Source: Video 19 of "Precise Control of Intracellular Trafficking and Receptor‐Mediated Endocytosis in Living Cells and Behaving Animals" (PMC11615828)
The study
The authors build a tool meant to tether chosen vesicles to the cytoskeleton on demand. One binding partner, FKBP, is fused to a vesicle marker; the other, FRB, to a microtubule-binding protein (EMTB-CFP-FRB). The drug rapamycin makes FKBP and FRB bind each other. They test the tool on several vesicle types, mainly in cultured COS7 cells.

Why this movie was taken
It is part of the tests of specificity, in which one vesicle marker carries FKBP and a second does not. Top row, green: mNeon-FKBP-Rab5b, an early endosome marker. Bottom row, red: RFP-Rab7a, a late endosome and lysosome marker without FKBP. Left: cell, with a boxed region; middle: box enlarged; right: computed vesicle tracks. EMTB-CFP-FRB is not shown. Rapamycin is normally used at 100 nM; its time of addition is not printed. The clock runs from 0 to 180 s, about 2.5 s per frame. Scale bars 10 µm (cell) and 5 µm (enlarged). The cell type (COS7) and the track colour code are not stated on the frames.

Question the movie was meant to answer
How do the distribution and motion of the Rab5b and Rab7a vesicles compare over the recording, and does either change?

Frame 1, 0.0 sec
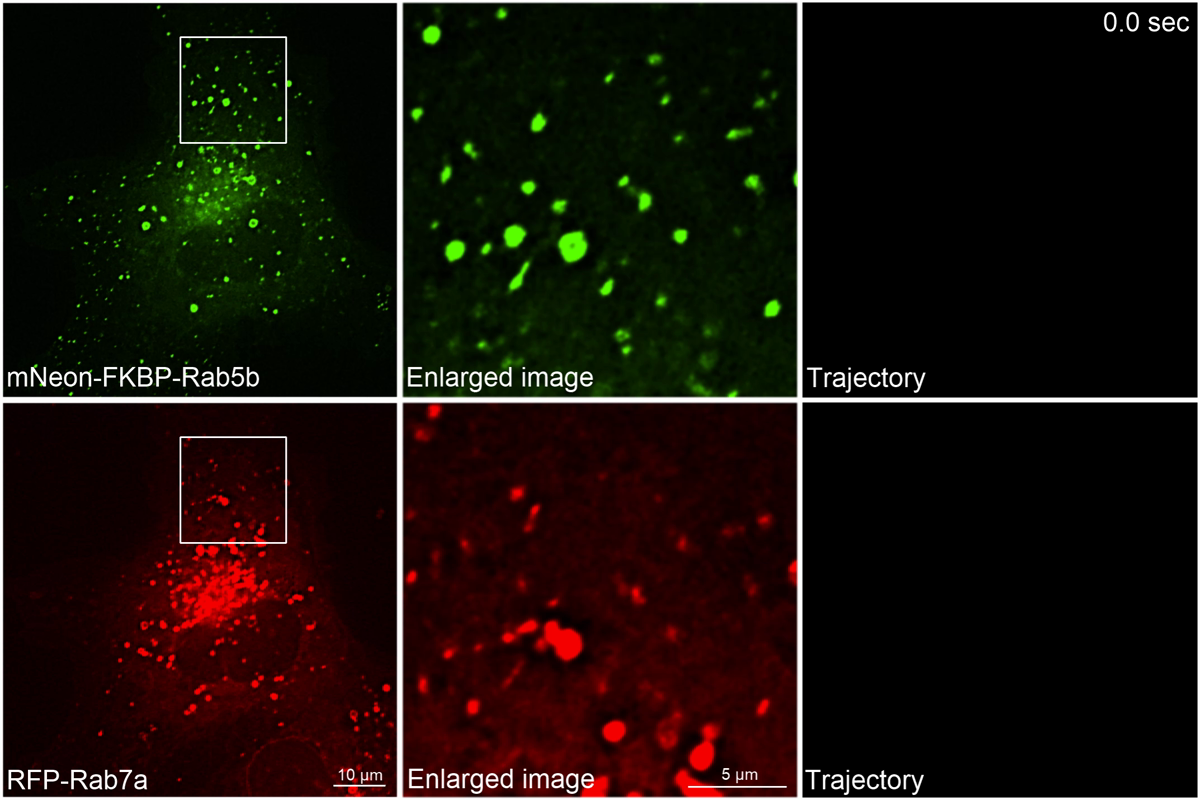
The cell is sorting internalised cargo through two endosome populations. Rab5 on early endosomes recruits effectors for fusion and sorting; as endosomes mature, Rab7 replaces it and directs traffic toward lysosomes. Both populations normally alternate between pauses and motor-driven runs on microtubules, with dynein carrying them toward the cell centre and kinesins outward. The experiment asks whether rapamycin, by bridging FKBP on Rab5b vesicles to FRB on microtubule-bound EMTB, can hold those vesicles in place while Rab7a vesicles, which lack FKBP, keep moving.

At the start, Rab5b endosomes are scattered from the perinuclear area to the periphery, mostly as small separate puncta. A few are swollen with ring-like profiles, perhaps because extra Rab5 promotes fusion, and one in the enlarged region is drawn out like a tubule. Rab7a vesicles crowd beside the nucleus, as expected where dynein gathers late endosomes, with fewer farther out. The largest Rab5b endosome in the enlarged region lies at nearly the same place as a Rab7a cluster; they may be touching or share a maturing compartment, and a shared membrane could be tethered too. One frame cannot show motion, the tracks are still empty, and whether rapamycin is already present is unknown.

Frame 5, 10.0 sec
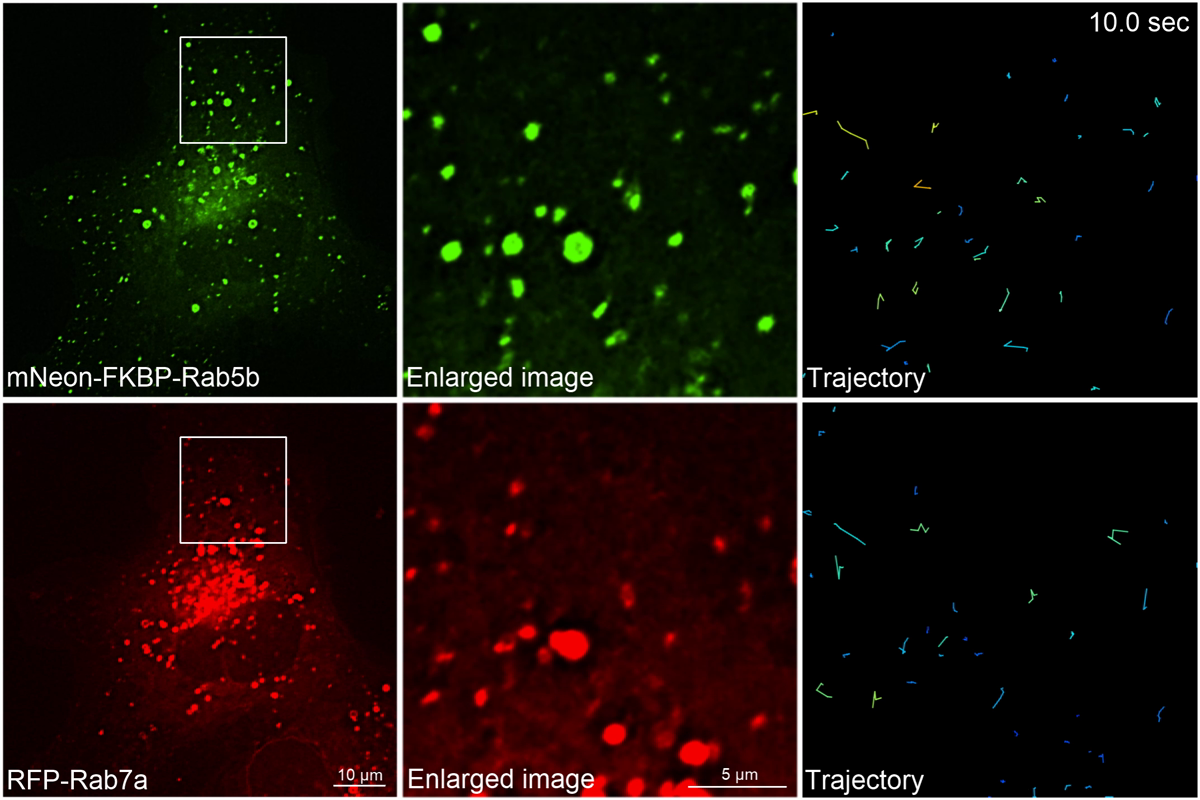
Both endosome populations are still moving, and neither looks tethered yet. Most vesicles only jitter or creep, and the swollen Rab5b endosomes stay almost in place, probably because large organelles meet more drag and crowding. Some small ones make short, fast shifts that suggest motor-driven runs. One Rab5b endosome travels about 2 µm outward, mostly within a few seconds, and another seems to hop about 1 µm inward to settle beside a neighbour.

The Rab7a tracks show similar brief excursions among many confined ones. One lies almost on top of the outward Rab5b track, so a single maturing endosome may carry both Rabs, and such carriers would blur the specificity test.

The Rab5b tubule stays extended until 7.5 s and is compact by 10 s. A motor pulling its tip may have let go, though fission or rotation out of focus could look the same. Ten seconds gives only a short baseline, and rapamycin timing remains unknown.

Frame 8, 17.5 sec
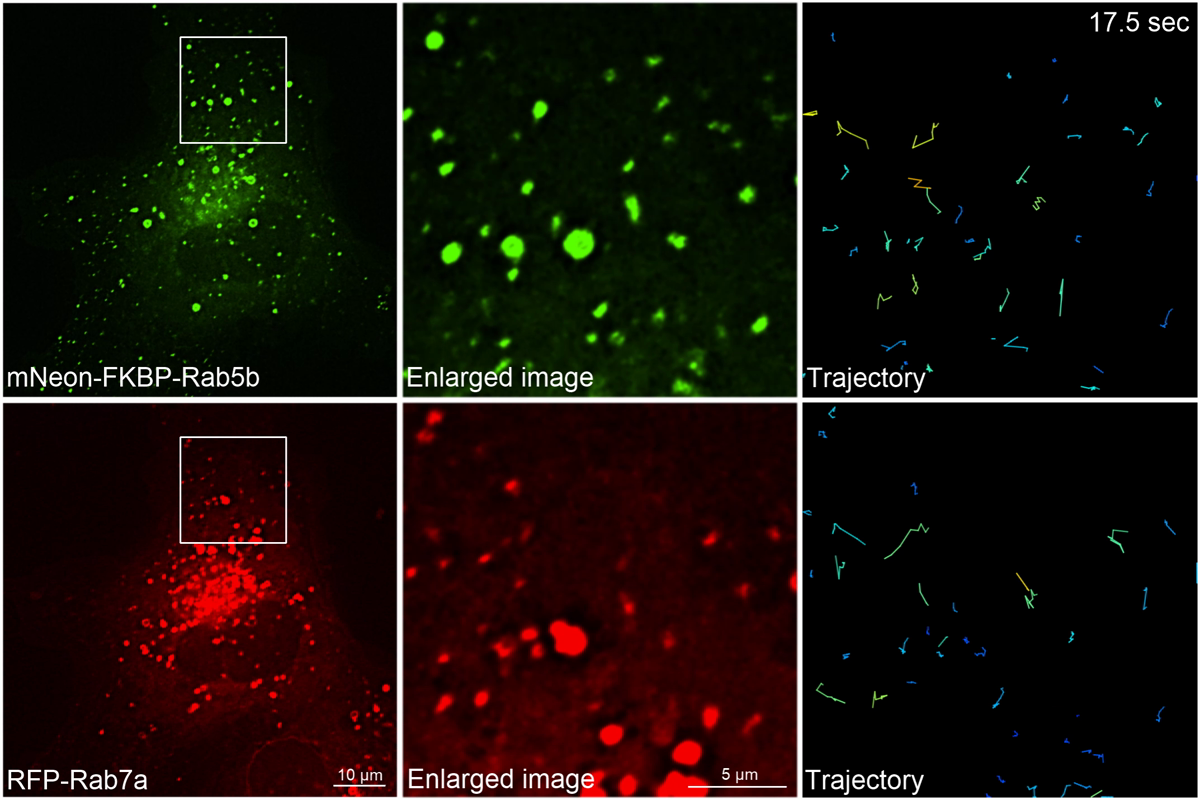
Neither endosome population looks tethered yet. Small Rab5b endosomes still break into runs, two of them moving outward by about 1–1.5 µm. One leaves its close neighbour with its largest step by 12.5 s, while the other makes most of its move between 12.5 and 15 s. Such uneven steps suggest brief engagement of motors, with kinesin the likely candidate. The swollen Rab5b endosomes barely shift. Rab7a tracks also lengthen, one by roughly 2 µm and another by a shorter jump, so both populations remain mobile.

One swollen Rab5b endosome appears to exchange or pull membrane with a neighbour. A separate punctum lies about 2 µm away at 10 s, an elongated process bridges the gap at 12.5 s, and by 15 s only a smaller punctum remains, closer to the endosome. Docking with partial fusion would fit Rab5's known role, but a tubule extending and splitting, or mere overlap, could look the same.

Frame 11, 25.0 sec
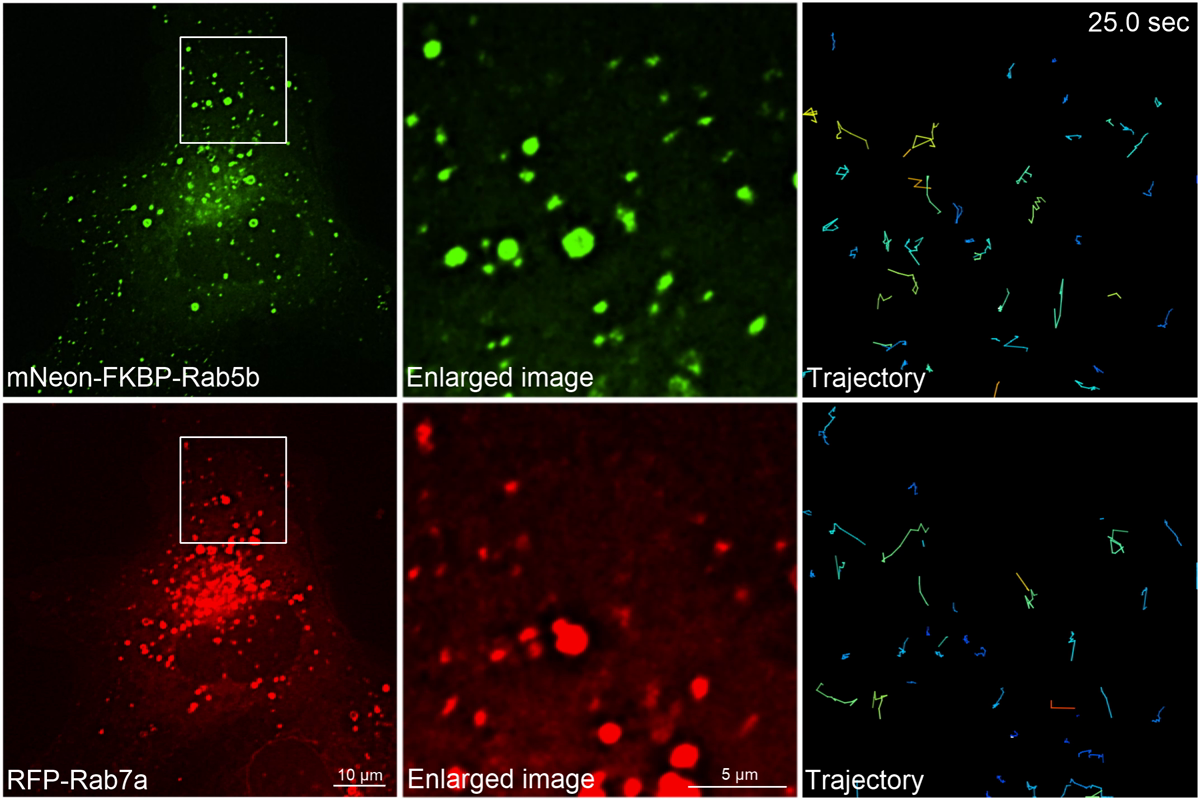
Both populations still use motor-driven transport, so neither shows the loss of motion expected from tethering. A medium-sized Rab5b endosome runs about 2 µm toward the cell centre, covering most of that by 20 s and then halting near a smaller one. The direction and roughly 0.6 µm/s speed fit a dynein run, with the stop probably marking motor release or a local obstacle. A Rab7a vesicle makes a similar move the opposite way, about 1.5 µm outward and mostly by 20 s, as kinesin could drive.

Rab5b membranes are also still being remodelled. The swollen endosome that seemed to interact with a neighbour shows a small projection at 20 s, and a separate punctum sits there by 25 s. Budding would fit, but so would a passing vesicle. An elongated endosome nearby becomes lobed and compact. Another Rab5b endosome is first visible only at 25 s, either through a fast run or by entering focus.

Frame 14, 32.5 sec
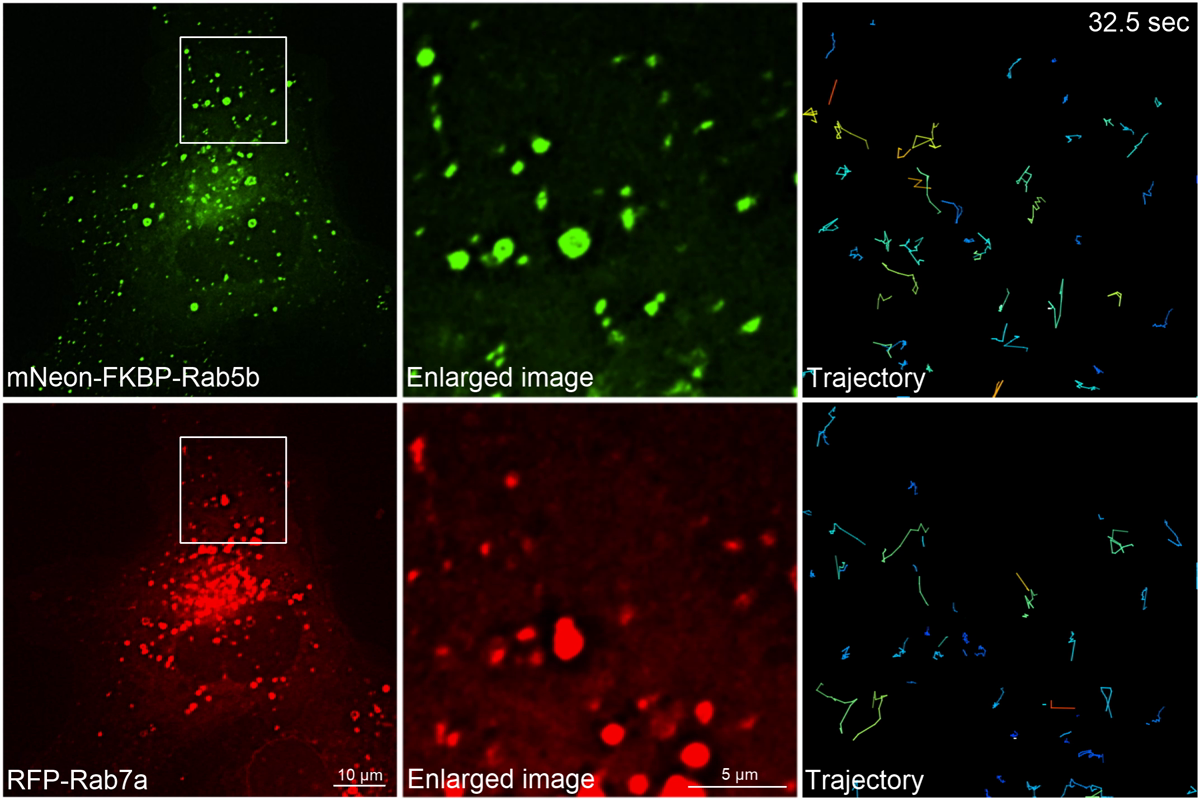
Transport continues on both Rab5b and Rab7a endosomes, so tethering is still not evident. A Rab5b endosome moves about 1.3 µm toward the cell centre, mostly by 27.5 s, then pauses. Another near the cell periphery moves outward by a similar distance. A Rab7a endosome holds nearly still until 30 s, then jumps about 1.2 µm inward by 32.5 s. These bursts average roughly 0.5 µm/s, compatible with dynein inward and kinesin outward, and the stops suggest that motors disengage or meet obstacles. Most other vesicles, including the swollen Rab5b endosomes, only jitter.

Late endosomes also keep making contacts. Two Rab7a vesicles close from about 1.6 µm apart to well under 1 µm, perhaps docking, though fusion is not visible. In the large Rab7a cluster, the smaller lobe swings around the larger without separating, which fits adhering organelles or one lobed compartment turning.

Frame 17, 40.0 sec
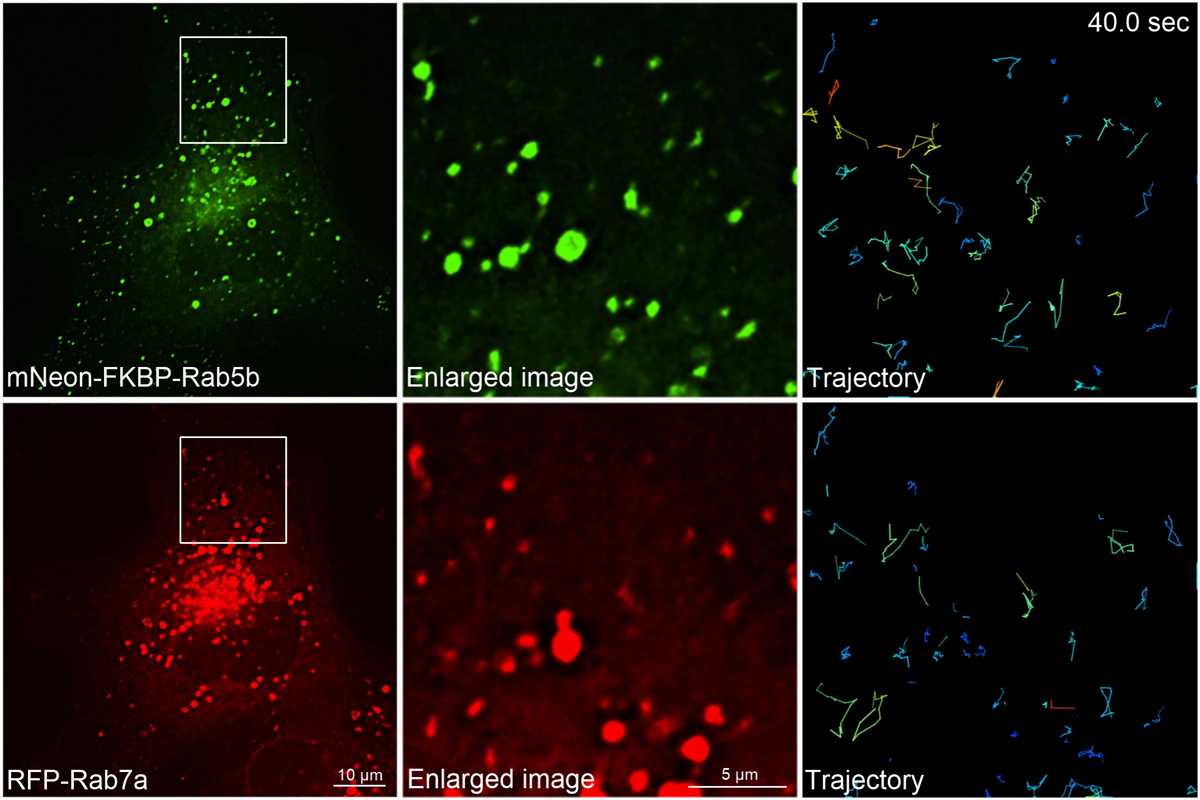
Motors still move both endosome populations, so tethering is not evident. The two Rab7a vesicles that had come together separate again: one runs about 1.9 µm outward between 35 and 40 s, leaving its partner over 2 µm behind. Kinesin could drive such a run, and the parting shows that their meeting was docking at most, not fusion. The Rab7a vesicle that had just jumped inward stays near its new place. A small Rab5b endosome leaves its neighbour, moves about 1.5 µm by 37.5 s, then stops midway between two others.

Rab5b endosomes are also making short-lived and longer contacts. One pair touches at 37.5 s and is apart again by 40 s. Another pair becomes a single body by 37.5 s and is elongated by 40 s, with a small punctum beside it. Fusion followed by tubulation would fit, but close docking below the resolution could look the same.

The smaller lobe of the Rab7a cluster now extends outward on a narrow neck with no matching Rab5b signal. It may be a docked late endosome or a Rab7a domain being pulled out, so the two Rabs do not fully share this structure.

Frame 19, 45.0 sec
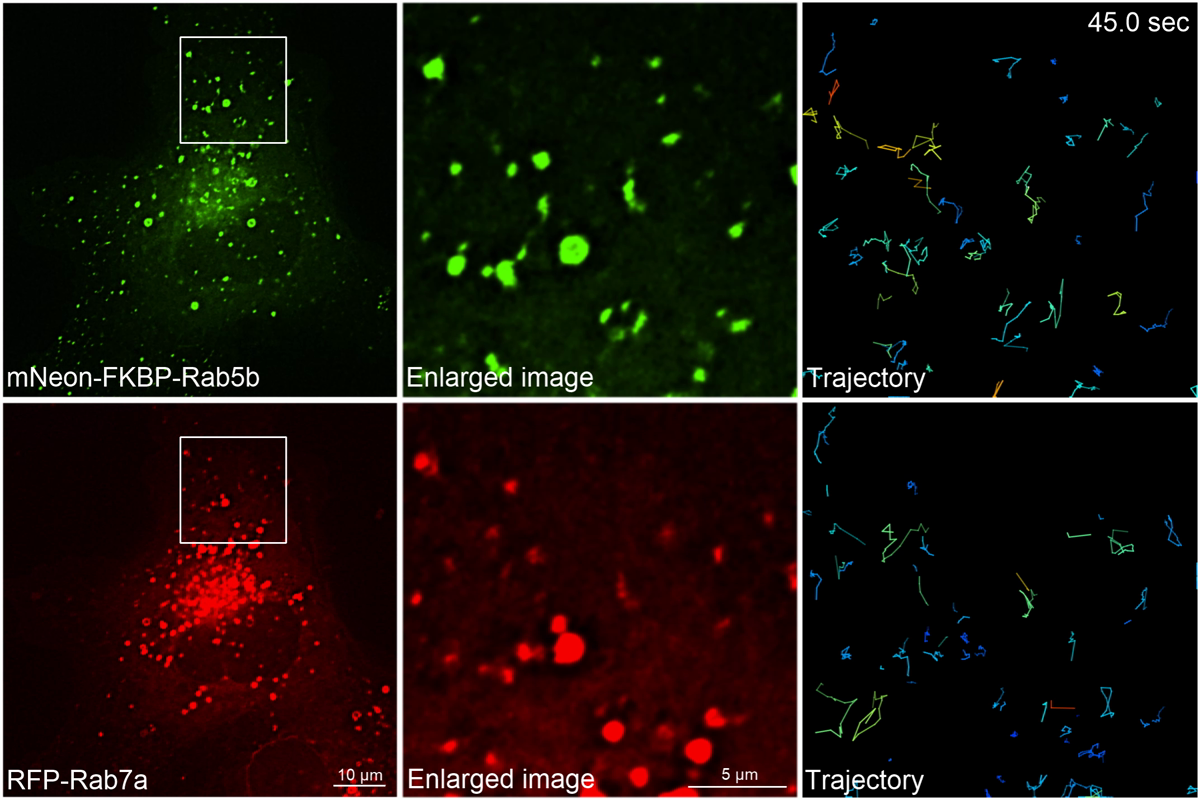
Endosomes keep meeting one another while most stay confined, and neither population stops selectively. Toward the cell periphery, two Rab5b endosomes about 1.4 µm apart at 40 s come together by 42.5 s and form a single elongated body by 45 s, compatible with Rab5-dependent docking and perhaps fusion. A faint Rab7a punctum and a new track of about 1 µm coincide with this body, so it may be a maturing carrier with both Rabs. At the region's outer corner, paired Rab5b profiles become more compact, as do the Rab7a profiles there, further hinting at shared or attached compartments.

A faint Rab5b strand links two endosomes at 42.5 s but is mostly lost by 45 s, as a pulled tubule that retracts, breaks or leaves focus would be. The lobe on the Rab7a cluster loses its narrow neck and sits as a rounded body against the larger one, favouring a docked late endosome over an extending tubule.

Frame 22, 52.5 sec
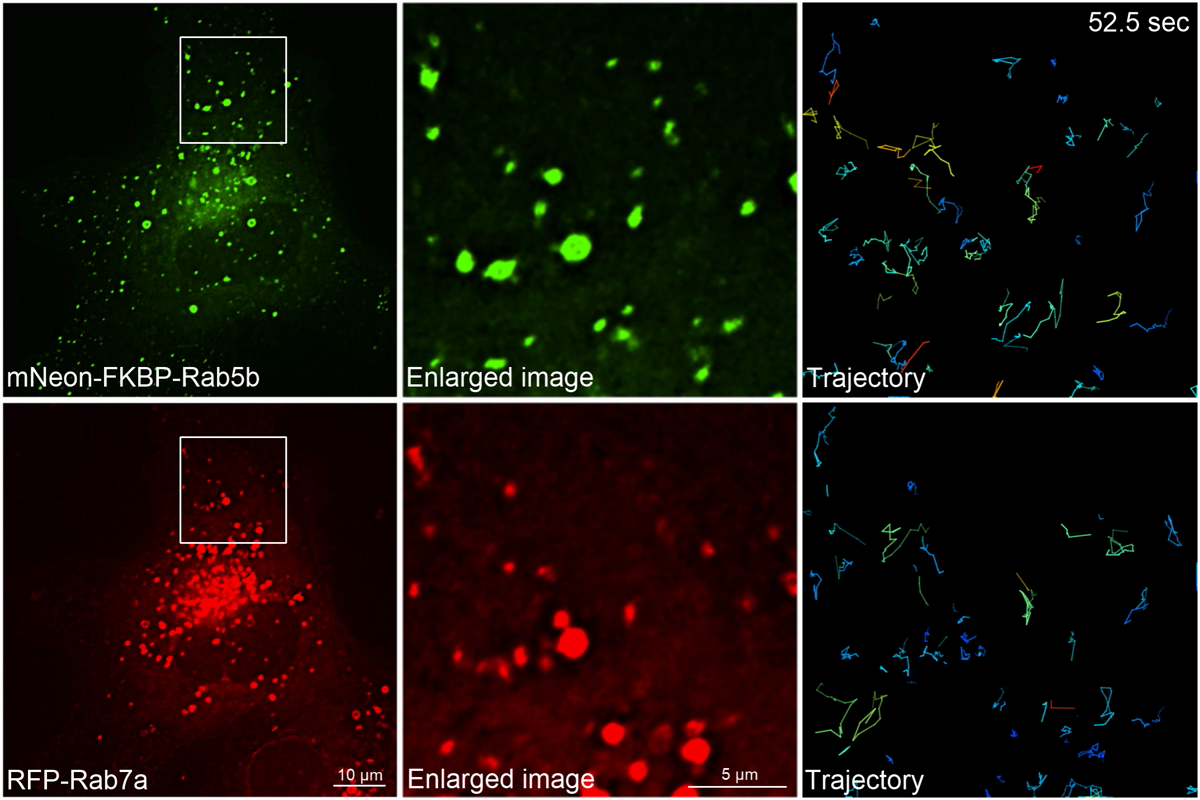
Rab5b endosomes are still running and exchanging membrane, so tethering remains unsupported. One small endosome creeps until 50 s, then jumps about 1.6 µm outward by 52.5 s, as kinesin could drive. Another emerges from beside a neighbour at 47.5 s, moves about 1 µm away by 50 s, then slows. The Rab7a tracks lengthen little, though this short lull says nothing about specificity.

The elongated Rab5b body toward the periphery splits. Its main part contracts inward by 50 s, while a faint punctum stays where the outer tip had been and persists at 52.5 s. Tubule fission would fit, but a docked pair separating also would, which weakens the earlier hint of complete fusion. A compact Rab7a punctum accompanies the main part but not clearly the tip, consistent with a maturing carrier sorting the two Rabs unevenly.

Nearer the nucleus, a swollen Rab5b endosome draws in two small neighbours and becomes one lozenge-shaped body by 50 s, through fusion or tight docking.

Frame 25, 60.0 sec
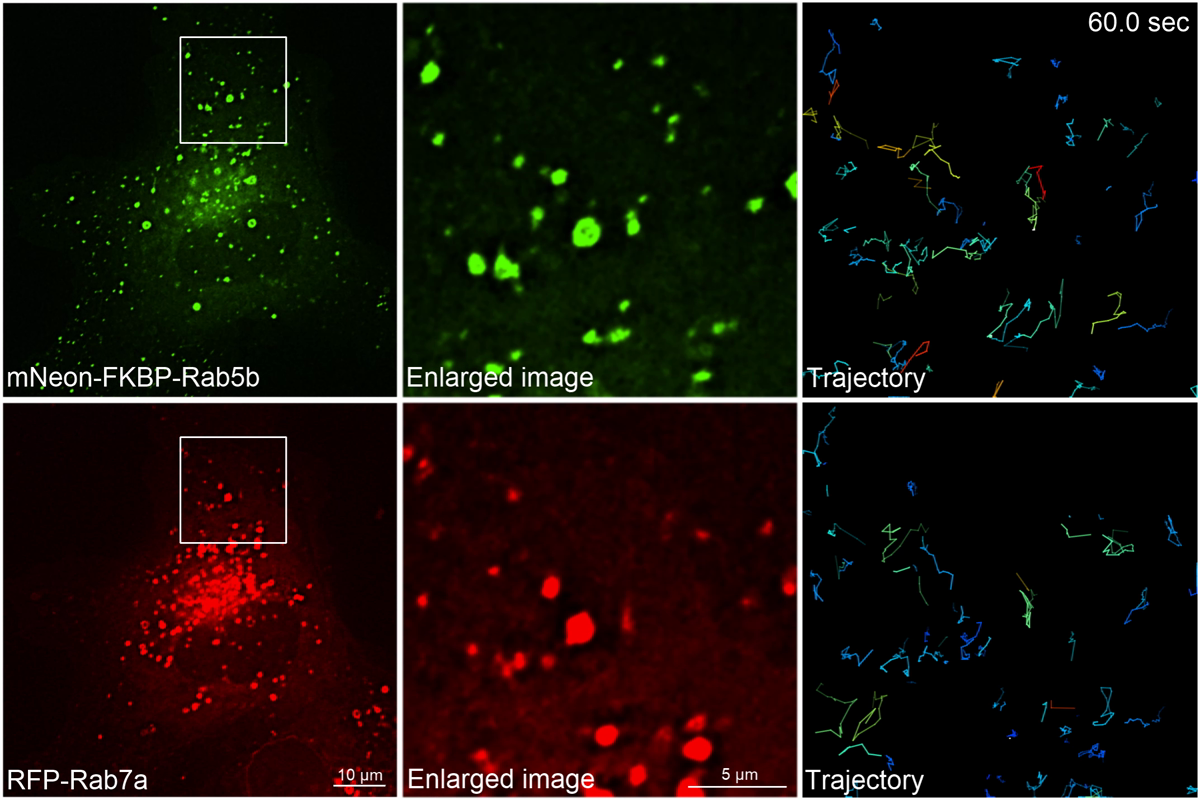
Endosomes are still being pulled apart and carried along, so Rab5b vesicles show no selective arrest. The smaller late endosome docked on the large Rab7a compartment detaches: their centres separate slowly until 57.5 s, then jump from about 1.6 to 2.6 µm by 60 s. Its outward path suggests kinesin overcame an adhesion, and the clean gap supports docking over a lobe of one organelle. It stops close to a Rab5b endosome, perhaps a new contact.

The swollen Rab5b endosome, now with a visible lumen, and the large Rab7a body shift outward together by roughly 0.8 µm, strengthening the case that they share a membrane or are firmly attached. Nearby, a smaller carrier stretches in both Rab signals by 57.5 s. By 60 s its Rab5b is in two puncta while Rab7a remains an elongated streak, as sorting or fission of a maturing endosome might produce. Such linked or dual-Rab compartments could carry any later tethering over to Rab7a.

